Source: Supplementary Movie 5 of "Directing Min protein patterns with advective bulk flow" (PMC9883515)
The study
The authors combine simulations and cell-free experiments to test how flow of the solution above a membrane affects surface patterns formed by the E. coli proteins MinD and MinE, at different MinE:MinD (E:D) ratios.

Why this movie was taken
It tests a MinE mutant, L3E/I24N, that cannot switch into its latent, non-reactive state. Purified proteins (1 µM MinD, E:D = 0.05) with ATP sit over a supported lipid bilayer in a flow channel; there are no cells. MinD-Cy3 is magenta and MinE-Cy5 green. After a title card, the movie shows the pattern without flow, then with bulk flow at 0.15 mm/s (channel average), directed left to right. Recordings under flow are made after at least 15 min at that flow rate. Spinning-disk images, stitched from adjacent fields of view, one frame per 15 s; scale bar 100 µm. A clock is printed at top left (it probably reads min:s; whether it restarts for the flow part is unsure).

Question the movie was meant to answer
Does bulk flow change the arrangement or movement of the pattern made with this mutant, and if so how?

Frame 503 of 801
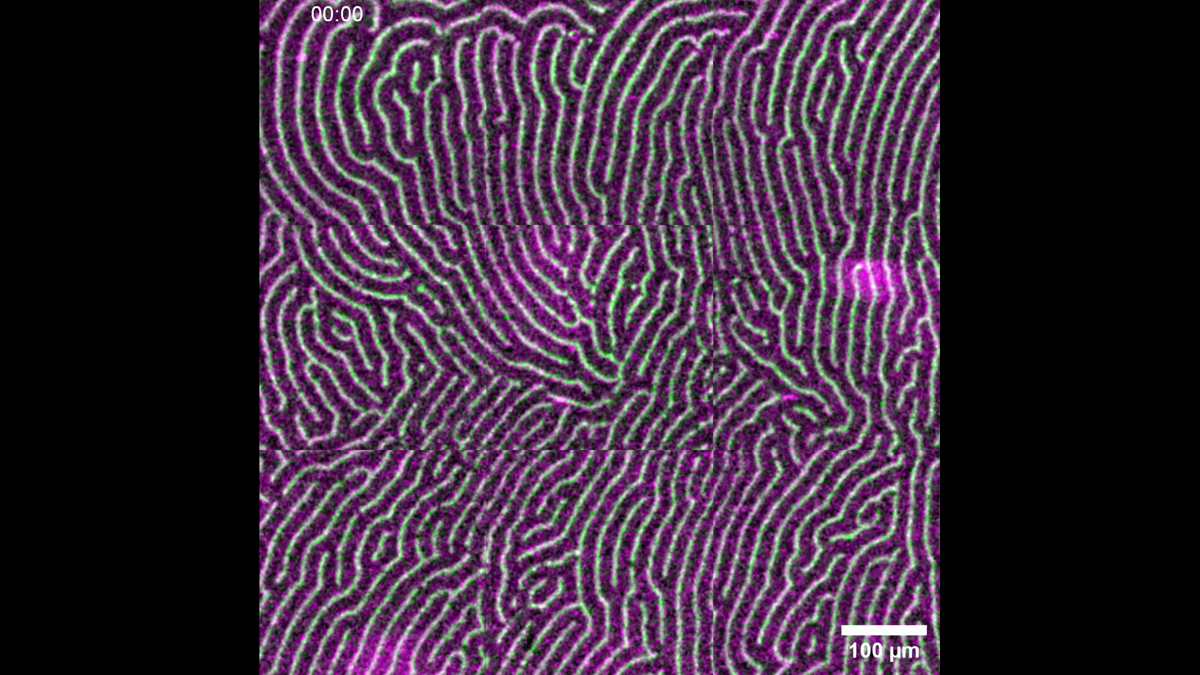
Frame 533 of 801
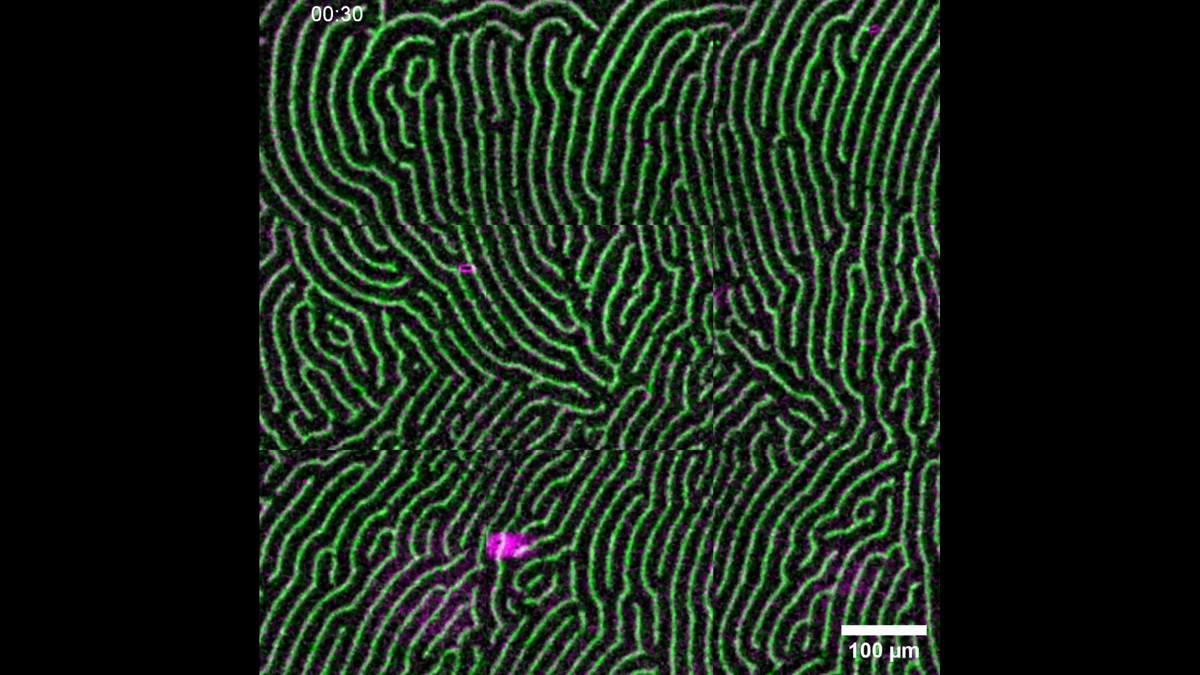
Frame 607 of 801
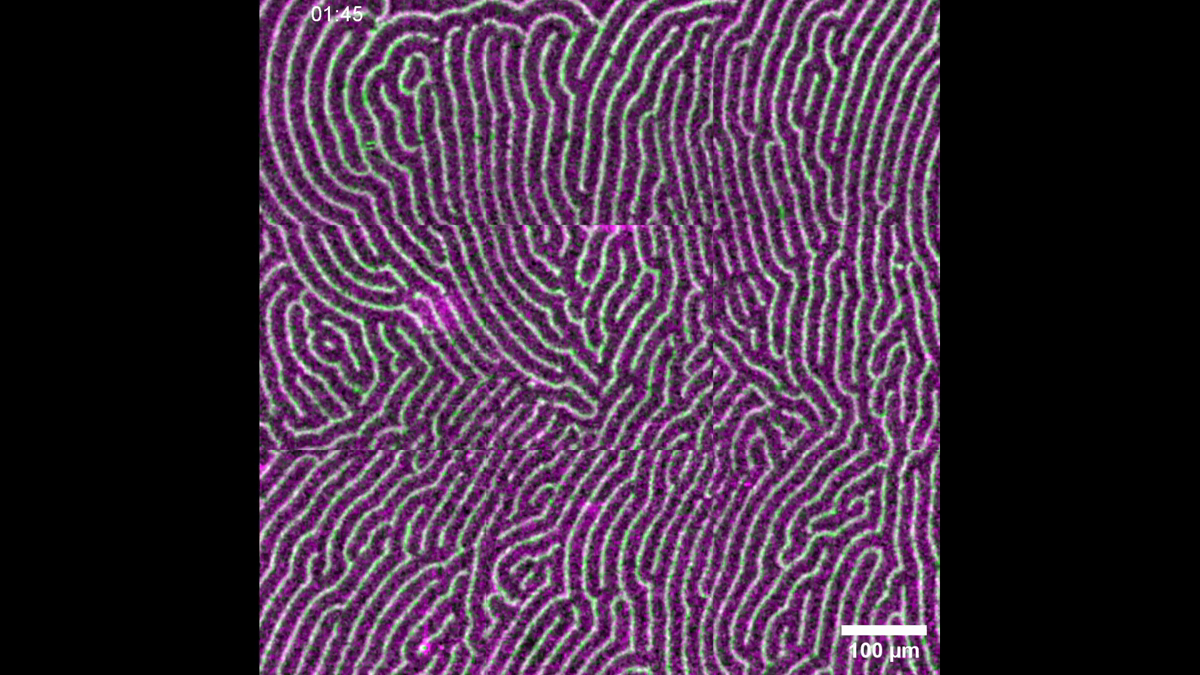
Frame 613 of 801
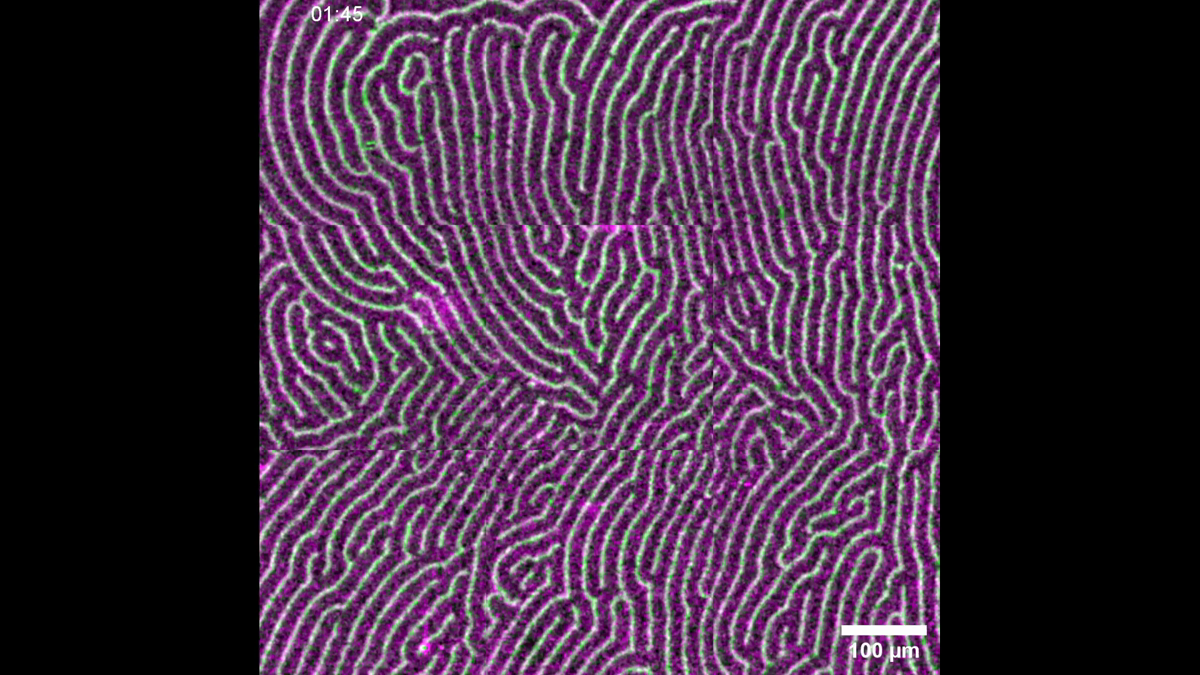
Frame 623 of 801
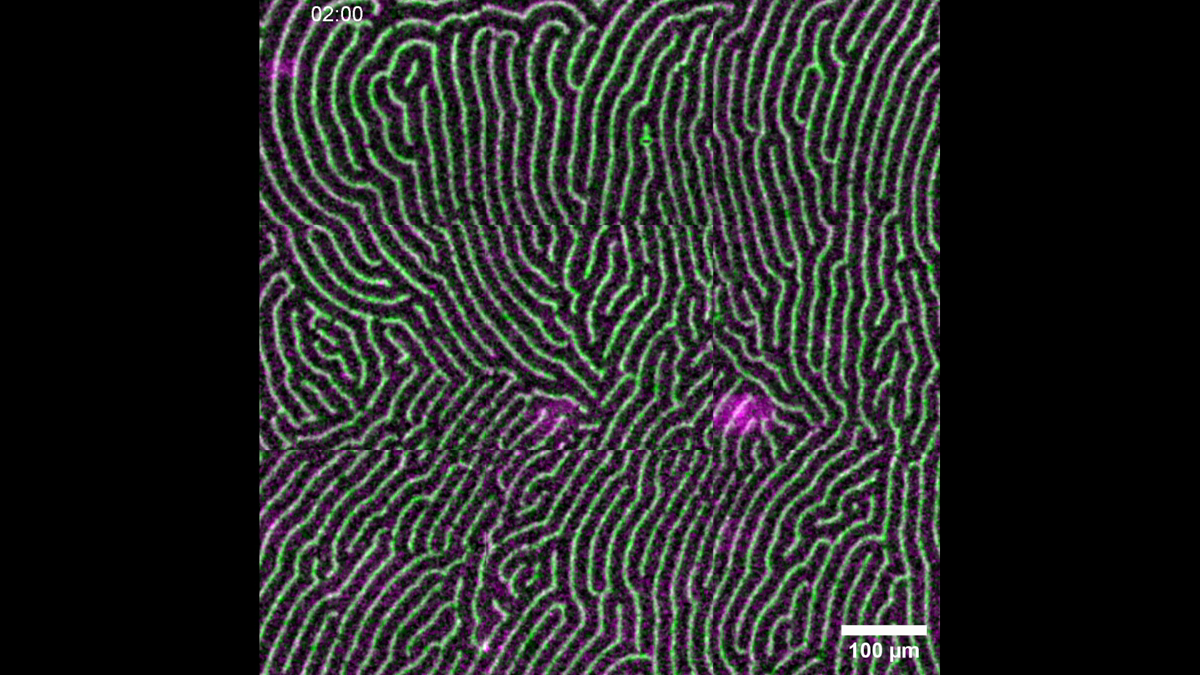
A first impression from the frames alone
Kinks and domain borders creep upstream while one domain stays fixed. Seen: most landmarks slide against the flow by about 45 µm over 04:45 (about 0.15 µm/s), while the upper-left domain stays, so this is not stage drift. No comparable common drift occurs without flow. Inference: borders and defects need not follow the wave crests. They can move with the group velocity, or at a speed set by small frequency differences between neighbouring wave trains, so upstream drift could coexist with downstream waves. The summary says landmarks that drift in wild-type flow recordings go with the flow, so opposite drift could be a signature of the switch-locked mutant. Why one domain is pinned is unexplained.

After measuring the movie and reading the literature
Mutant Min pattern landmarks creep against the flow
In the one mutant flow recording, kinks and domain borders slid slowly upstream, while in 5 of 6 wild-type flow segments they slid downstream; the idea that the mutant's waves were meanwhile moving downstream is probably a sampling illusion, and the authors' later addendum says this recording was too slow to tell.

Decisive tests are missing: only one mutant flow recording exists here, without flow reversal or fast sampling, and my attempt to settle wave direction from image seams failed.

In this cell-free experiment MinD and a non-switching MinE mutant form moving stripes on a membrane while fluid passes left to right. The first reader saw kinks and domain borders creeping against the flow. That is real. Tracking crest orientation, which ignores wave phase, the pattern shifts 48 µm upstream in 285 s, against about 2 µm without flow. Seven of eight landmark windows move at 0.09-0.20 µm/s; the upper-left nest moves at 0.025, the weak end of a left-to-right gradient. Synthetic waves show the tracker is not fooled by crest steps. Against a pure flow effect, one of eight no-flow windows drifts at 0.136 µm/s.

The proposed contrast, upstream landmarks over downstream waves, fares worse. Stripes advance about 0.645 cycle between frames, which fits either 0.90 µm/s upstream (23 s period) or 0.48 downstream (42 s). MinE trails MinD in eight of eight wild-type segments, and lies on the inner side of four of four mutant spirals. Under flow it lies on the downstream side in all 247 windows, which suggests upstream waves. The paper's 6 s control reads downstream and speaks against this, but the 2024 addendum finds a period near 20 s and calls those data unsuitable. It does not declare this recording upstream; that is my inference.

If crests go upstream, landmark drift the same way needs no paradox: modulations move at the slope of frequency against wavenumber. The slope has the right sign but gives only 0.05-0.13 µm/s with scatter, and the wrong sign at the left edge. So the mechanism is untested, and slow relaxation of the pattern remains a serious rival.

The wild-type comparison is what remains. Landmarks move with the flow in five of six segments (two samples), including three of three at E:D = 10, where crests move upstream and the drift turns round on reversal; the sixth shows none. Whole-field tracking at E:D = 10 was noisy. The mutant is opposite. I found no mention in the text, figures or supplements examined. Mutant, E:D, wavelength and flow system differ together, so the switch cannot be credited. A mutant recording at 1 frame per second with flow reversal would decide it.

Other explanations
1. Upstream drift over downstream crests (first reader's premise; Fig 2C). For: the paper's histograms and the 6 s control S31, which shows about +0.6 µm/s downstream; a 23 s upstream wave should have been resolved at 6 s, so S31 is the strongest evidence against my branch choice. Against: MinE would have to lead MinD; period 42 s, not about 20 s; the addendum says both Fig 2C and S31 are unsuitable. About 15-20%.
2. Stage or stitching drift. Against: spatial gradient within one frame. About 1%.
3. Free ends jumping between bands at 15 s. Against: frozen-wall control gives zero; growth linear with lag. About 3%.
4. Slow relaxation or ageing of a pattern still adapting to flow. For: left-to-right gradient, and one no-flow window at -0.136 µm/s. Against: 108 of 108 flow tiles negative. Not excluded; about 30%.
5. Signature of the switch-locked mutant. For: sign opposite to 5 of 6 wild-type segments. Against: n = 1 mutant recording, and E:D, wavelength and flow system (open) differ too. Cannot tell.

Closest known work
PMC11297173 (opened), nearest: addendum by the same authors. Same: mutant period about 20 s, 15 s sampling inadequate, 'only downstream' unsupported. Differs: no landmark drift, and it does not say which way the original waves went. Left as new: the landmark-drift measurement itself and its opposite sign to wild type.
PMC9883515 (opened): same data, crest direction only.
PMC5874059 (opened by search): Dictyostelium waves under flow; the retrieved passages describe no counter-flow border drift.
PMC5561252 (abstract only): spiral drift in electric fields, different driver.
That wave-train borders move at group or frequency-difference velocity is established wave theory, not a tool result.

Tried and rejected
Seam test (delay between stitched fields) for crest direction: offset and delay not separable, interior controls poor (R 0.37-0.73), dropped (a check returned nothing). First tracker script returned nothing. First wild-type tracking was noisy at E:D = 10: at 0.23 mm/s the whole-field shift changed sign with lag (-8, +14, 0, +8, -2, +20 px), and the reversed segment likewise; a tile median with bootstrap was then used, so the E:D = 10 drift is the weaker wild-type evidence. Its pixel step is about 0.023 µm/s. Literature searches found no report of Min landmark drift under flow.

